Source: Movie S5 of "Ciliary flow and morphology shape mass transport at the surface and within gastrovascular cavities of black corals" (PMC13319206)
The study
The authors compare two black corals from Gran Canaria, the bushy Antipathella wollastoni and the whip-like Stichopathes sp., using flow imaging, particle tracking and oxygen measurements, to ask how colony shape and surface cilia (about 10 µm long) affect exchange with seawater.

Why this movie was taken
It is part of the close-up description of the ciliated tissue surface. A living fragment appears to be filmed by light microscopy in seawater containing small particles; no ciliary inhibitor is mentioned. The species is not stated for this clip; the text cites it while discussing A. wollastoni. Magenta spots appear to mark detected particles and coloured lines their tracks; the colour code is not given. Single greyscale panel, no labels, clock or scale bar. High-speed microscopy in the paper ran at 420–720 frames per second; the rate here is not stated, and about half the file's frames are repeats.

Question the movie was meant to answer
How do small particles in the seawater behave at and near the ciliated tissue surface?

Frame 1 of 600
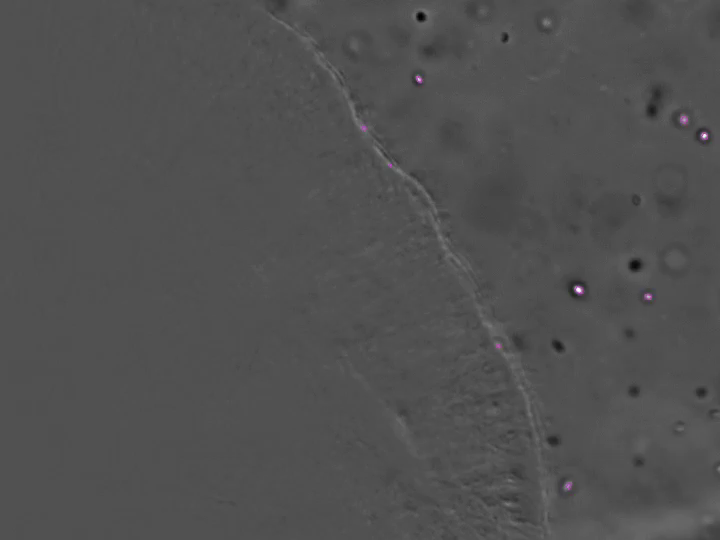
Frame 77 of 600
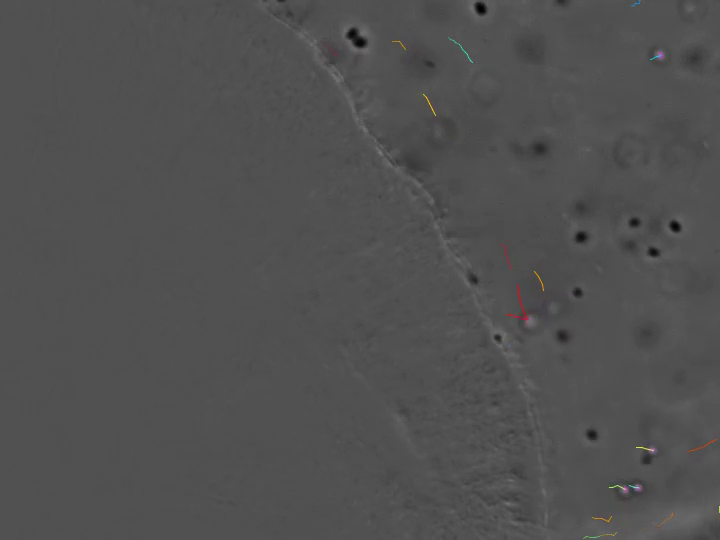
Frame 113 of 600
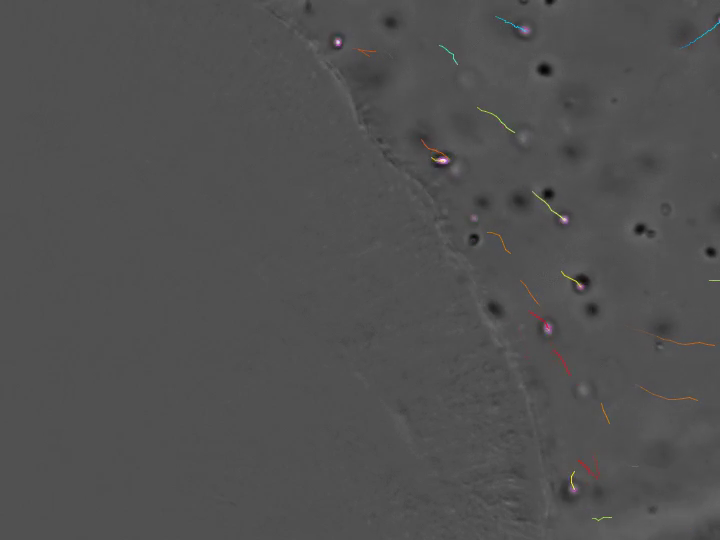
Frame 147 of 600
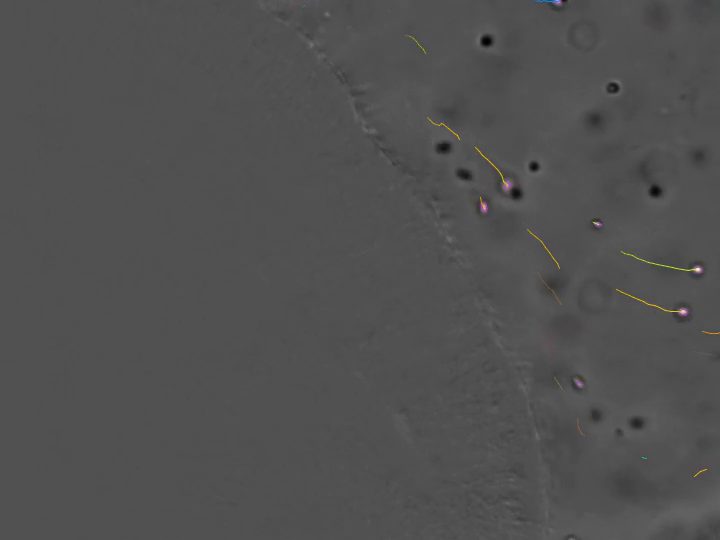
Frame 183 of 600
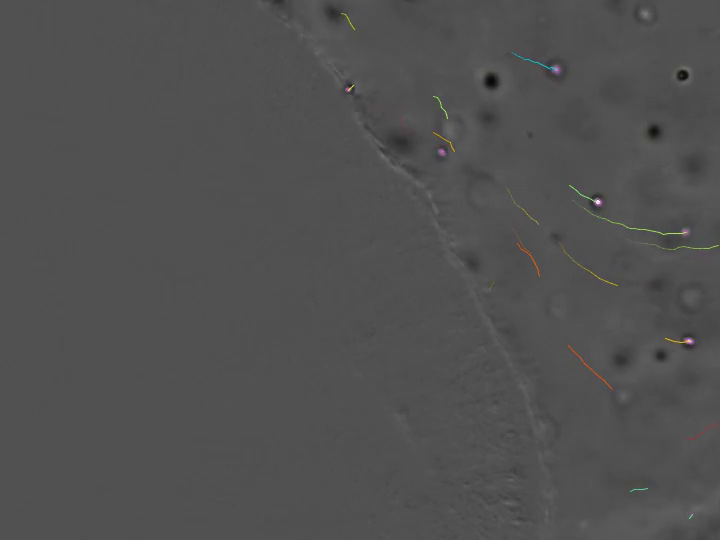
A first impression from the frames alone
Flicker stripes travel mostly upstream, opposite to the water, with a beaded fringe that may mark metachronal crests. The notes report that stripes in the ciliary flicker move mostly against the particle stream. In the sheets, once edge contrast is weak (about 188 to 411), the upper and middle edge has a beaded fringe while the lower edge looks smoother. An antiplectic wave, running against the effective stroke, would give opposite wave and water directions; visible recovery strokes could too. A local change in fringe could mean that cilia are coordinated differently along the surface. The upstream stripes come from the frame-by-frame reading. The link between beads and wave crests is a guess.

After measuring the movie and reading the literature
Coral cilia flicker drifts weakly upstream near tissue
Right beside the tissue of a black coral, the flicker of beating cilia moves slightly more often against the water than with it, but the pattern loses step within about one stripe spacing, so it is not a sustained wave running along the visible edge.

First, what went against me. My first version said the upstream flicker was confined to the upper edge and reversed a few pixels out. A stricter rejection of passing particles removed the first claim and most of the second.

What remains is simple. In a band about 8 px deep at the tissue, flicker near 0.155 cycles per frame is biased against the water: 44 of 57 particle-poor windows in this one clip, 15/19 on the upper edge and 29/38 on the lower. The bias is weak, median index 0.24, and 13 windows go the other way. Spectra put the spacing at 20-31 px and the speed near 3.5 px per frame.

Is it a wave running opposite to the effective stroke? A sustained wave should stay in step over several spacings. I balanced the direction of the same windows and injected a wave strong enough to give the observed bias: coherence at 20-40 px rose to 0.22-0.28. The real windows give 0.02-0.06, the same as no wave. A sustained wave of fixed spacing along the visible edge is therefore not supported. Coordination between near neighbours is not excluded: injected patches with short phase memory can look like the data. Waves across the line of sight would also be missed.

Movie S1, finely sampled in time, also loses phase by 20-30 px. It shows a small one-way bias near the tissue, mainly in harmonics and at 9-13 px, but its water direction is unknown.

The likely source is the movement of single cilia or tiny groups. Recovery strokes near the surface are the leading candidate, but untested. S1 even offers evidence against: outer cilia show no opposite bias, and the bias is not in the slowest motion.

The beads are moving: 4-7% of fringe variance is static in frames 188-411. They stand out then probably because the bright-then-dark edge residual crosses zero in mid-movie, while flicker strength on the upper edge changes little. The far lower edge does flicker less.

Aliasing is unlikely: the paper's beat rate implies about 100 frames per second and a band of 9-15 µm, matching 10 µm cilia (inference).

The paper invokes metachronal coordination without giving direction or coherence in the passages read. Its Fig. S2A is a kymograph with short patches of both slopes. The useful residue is a caution, from one clip, about assuming long-range phase order.

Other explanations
A. Sustained antiplectic wave along the visible edge (about 5%). For: sign. Against: a check. The test assumed one fixed spacing of 22 px and frequency; a wave whose spacing varies would be harder to detect, and edge-on projection hides waves across the line of sight.
B. Short-range antiplectic phase gradient (about 30%, overlapping the 75%). For: S1 phase lag 0.15-0.31 cycle at 20 px (heights 0-8 px). Against: coherence there is only 0.07-0.12. Injected waves with short phase-correlation (sigma 8 px, amplitude 0.3) give only 0.06-0.07 at 20-40 px, close to the real 0.01-0.05, so this is NOT excluded.
C. Particle contamination. It created the false upper/lower contrast and most of the height reversal, but it drives the index downstream and cannot create an upstream bias.
D. Aliasing (about 3%, inference). The clip's rate is not stated. Taking 0.155 cycles/frame as the paper's 15-18 Hz gives 97-116 fps; with 7 px/frame and 271-409 µm/s, about 0.35-0.6 µm/px, so the 25 px band is 9-15 µm, matching 10 µm cilia. The alternative would make the scale about five times coarser.
E. Compression/overlay (about 2%): the lobe is confined to the ciliary band.

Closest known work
Nearest opened: PMC13319206 (source): asserts metachronal beating and plots one kymograph; does not report direction or coherence in passages read. Left as new: a weak upstream bias (44/57 windows, one clip) with no long-range phase order.
PMC11048255 (opened at passages): review defining antiplectic waves and describing curved recovery strokes closer to the surface; no coral passage returned.
PMC13111671 (opened at passages): surface currents by bead tracking, including antipatharians; says coral cilia are capable of coordinated metachronic movement and cites Poon et al. 2023 on reef coral larvae (not opened).
PMC9940908 and PMC7200650: search results only, not opened.
Five searches returned no black-coral metachronal measurement; the index is incomplete.

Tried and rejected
Upper-only upstream bias and strong height reversal: withdrawn after stricter particle rejection. Sign counts in 60 x 100 px windows were weak: offset 0..3 upper 12/19, lower 14/24; -4..-1 upper 13/20, lower 15/22; blocks 7/9 and 5/9. Blob masking removed 35-50% of the band. Without particle rejection the net index is downstream even in the band. S1 stroke direction could not be assigned. In S1 the fundamental shows no bias at 0-8 px; only harmonics, and 9-13 px, do; a slight +0.037 [0.003, 0.067] at 36-44 px shows the floor is not exactly zero. S2 and S4 unsuitable.

